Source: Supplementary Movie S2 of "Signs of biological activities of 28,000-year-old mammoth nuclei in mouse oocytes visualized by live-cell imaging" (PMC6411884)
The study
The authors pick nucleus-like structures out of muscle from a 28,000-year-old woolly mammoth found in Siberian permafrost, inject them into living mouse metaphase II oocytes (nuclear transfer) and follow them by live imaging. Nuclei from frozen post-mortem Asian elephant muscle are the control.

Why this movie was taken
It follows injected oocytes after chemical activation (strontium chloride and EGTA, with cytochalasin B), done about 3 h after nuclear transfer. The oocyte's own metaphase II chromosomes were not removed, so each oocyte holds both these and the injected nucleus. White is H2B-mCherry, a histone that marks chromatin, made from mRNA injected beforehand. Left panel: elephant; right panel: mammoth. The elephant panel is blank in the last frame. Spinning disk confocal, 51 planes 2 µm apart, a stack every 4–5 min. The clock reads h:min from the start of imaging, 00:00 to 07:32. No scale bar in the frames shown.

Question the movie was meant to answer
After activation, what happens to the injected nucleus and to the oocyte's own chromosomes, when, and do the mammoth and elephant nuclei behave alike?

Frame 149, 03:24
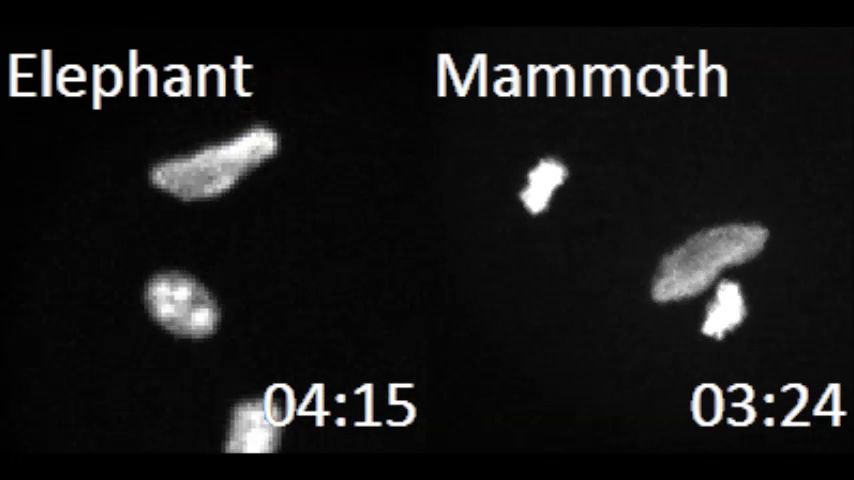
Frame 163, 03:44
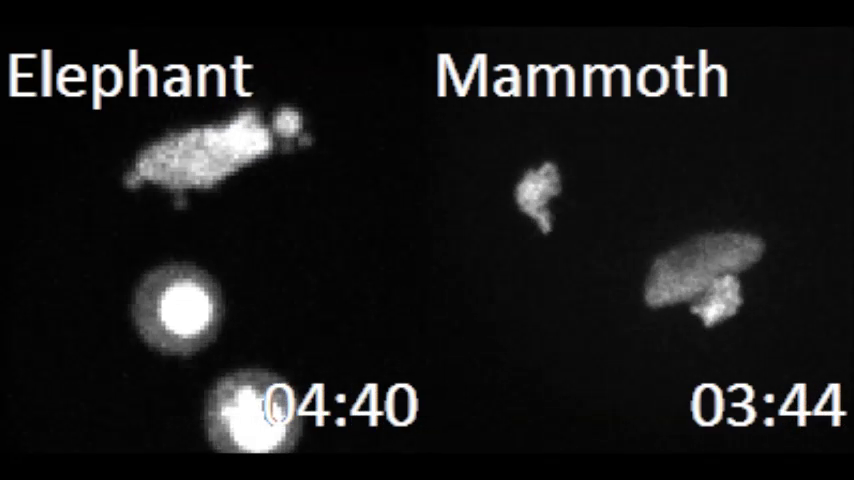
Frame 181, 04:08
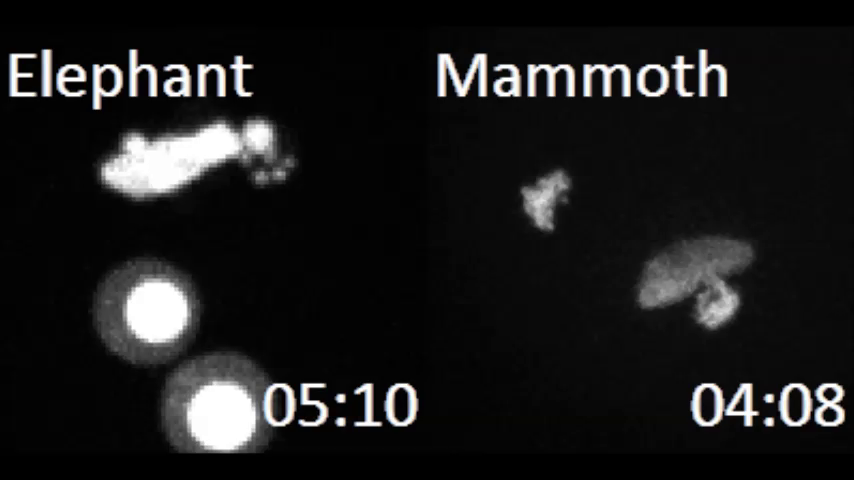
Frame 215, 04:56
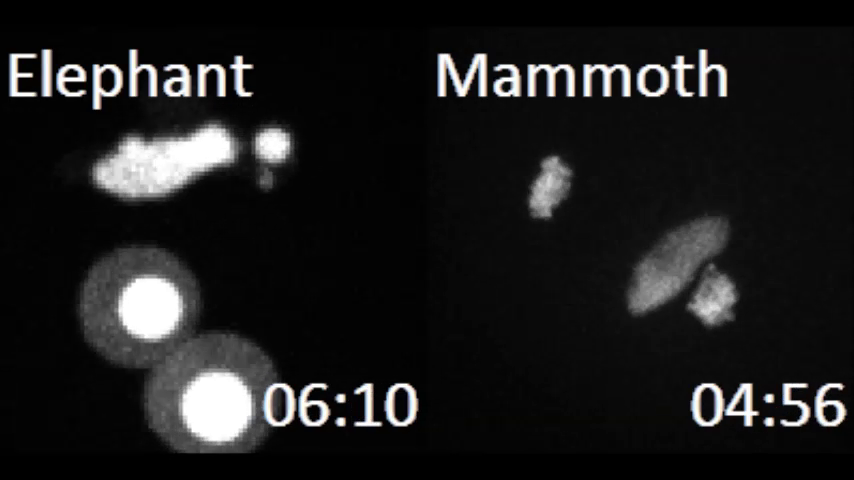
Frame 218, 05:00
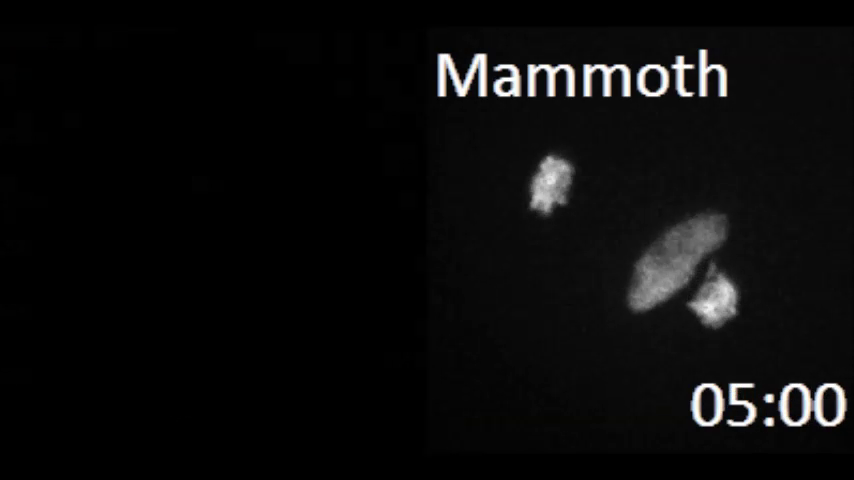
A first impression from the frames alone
The sets look like a ring and then compact bars or clumps, as in a temporary metaphase III-like state before pronuclei form. Seen: the near set rounds into a ring with a pale centre at 04:04–04:28, then becomes ragged again by 04:40–05:08. The far set changes from a ragged wedge into a short bar at 04:40–05:08. Both then swell together by 05:20. Established: weakly activated mouse eggs can re-arrest with condensed chromosomes on a new spindle (metaphase III). Inference: a ring seen face-on and a bar seen edge-on would fit chromosomes gathered again on small spindles after CDK1 activity partly recovered. Alternative: a slow, uneven telophase with high MAPK activity, or an early attempt at envelope assembly that failed.

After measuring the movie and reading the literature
Egg chromosomes pause in telophase before nuclei form
After separating, this egg's two chromosome sets stay condensed and change shape slightly for about two and a half hours before swelling into nuclei; the one comparable egg with a microtubule marker kept its sets at the ends of a single old spindle and showed no new spindles.

What cannot be tested comes first: the index egg has no microtubule channel, no 3D stack and no kinase reporter. Whether it built metaphase III spindles can only be inferred from one other egg.

The reader noticed that the mammoth-injected egg's own chromatid sets change shape between anaphase and pronuclei. The wait is real: chromatids part at 02:48-02:52 and swell at about 05:20. The shape change is partly real. The far set is more ragged from about 03:41 to 04:36 and smoother after (solidity mostly 0.85-0.91, then 0.92-0.96), with some overlap between the periods. It was already a smooth bar at 03:16-03:32, so the later bar is not new. The near set has a pale patch around 04:04-04:32, darkest at 04:23, but it lies off-centre beside the overlapping mammoth nucleus, the core is never dimmer than the rim, and similar dark spots recur later. Clipping before 03:36 and a dimming shared with the mammoth nucleus exaggerate the change.

The best test is MOESM5, the 1 opened post-activation egg with EB1. It waits nearly as long and goes from compact to ragged to smooth. EB1 marks one barrel of parallel bundles between the sets, rising from 62 to 95 against cytoplasm of 35 to 42. No array surrounds either set, although the same threshold finds the metaphase spindle. This looks like a telophase central spindle. Against a simple story, the sets draw slightly closer (47 to 40 px), the midzone strengthens, and EB1 on the sets rises a little; sparse microtubules there are not excluded. 

A condensed wait occurs in 4 of 4 mammoth-injected eggs, each ending in round pronuclei without another anaphase. Measured raggedness followed by smoothing is found in only 2 of 4; a hollow-looking set in 1 of the 3 others.

The paper does not discuss this in the passages read. Fig. 3h at 04:20 pictures ragged sets flanking the midzone, and Fig. 4a shows a bar and a pale-centred oval as partner sets in a sperm-injected egg. Strontium-activated rat eggs are known to hold condensed telophase masses until 3 h, while true metaphase III has several spindle-like structures.

I judge this an ordinary prolonged telophase II (about 85%), with metaphase III about 6%. The cause, such as slow MAPK decline, is untested. The short elephant wait is one egg and cannot show a donor effect.

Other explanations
1. Metaphase III-like spindles on each set: about 6%. For: long condensed delay, pale patch, bar, slight approach of sets and strengthening EB1 in MOESM5; M-III is known in weakly activated eggs. Against: 0 of 1 EB1 egg shows an array around either set; the bar exists right after anaphase; no closed ring; 4 of 4 eggs form pronuclei without another anaphase. Not testable in the index egg.
2. Projection and display effects (tilt, overlap, clipping before 03:36) as the whole story: about 6%; a likely contributor in any case. Against: far-set raggedness persists over many time points, and similar raggedness is seen in MOESM5.
3. Early envelope assembly that fails and restarts: about 3%. For: compact, ragged, smooth. Against: no area rise before 05:20. No envelope marker, so untested.
4. The mammoth nucleus causes the long wait: a separate question, not testable. 4 of 4 mammoth eggs wait about 95-148 min and 1 elephant egg about 40 min, but with one control egg, different files and no uninjected egg.

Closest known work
NEAREST: PMC3288063 (passages opened). Same: after strontium, chromosomes sit as a condensed mass at each pole in early telophase II; most eggs stay so until 3 h, and by 6 h most are starting to decondense. Differs: fixed rat eggs, second polar body extruded. It also describes true M-III with several spindle-like structures, not seen in our 1 EB1 egg. Left as new: only a live view of slight loosening and re-smoothing in 2 eggs, which is descriptive.
PMC7982476 (opened): M-III with scattered chromatids and no pronuclei, or a third meiosis; differs from two sets and two pronuclei.
PMC4058113 (opened): MAPK falls late, near pronuclear formation; a possible cause of the wait, disputed in that paper and untested here.
PMC8448345 (opened): live anaphase II with a central spindle in ethanol-activated mouse eggs; the passages read do not treat set shape.
PMC6101414 (opened): live H2B-mCherry at pronucleus formation; about nucleolus precursor bodies.
PMC6680117 (opened): live anaphase II chromosomes; no telophase shape sequence in the passages read.

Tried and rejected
Ring index: no closed ring, and dark spots recur outside the claimed times; not calibrated on a known ring. Bar as a new state: rejected, same eccentricity at 03:16-03:24. Separate spindles in the EB1 movie: none found, metaphase spindle as positive control. H2B dimming as decondensation: rejected, the mammoth nucleus and background dim too. Near-set values at 03:36-03:56 and MOESM7 weak after frame 205: dropped because two bodies merged. Numerical alignment of the MOESM5 panels: outline check inconclusive, merged panel relied on instead.

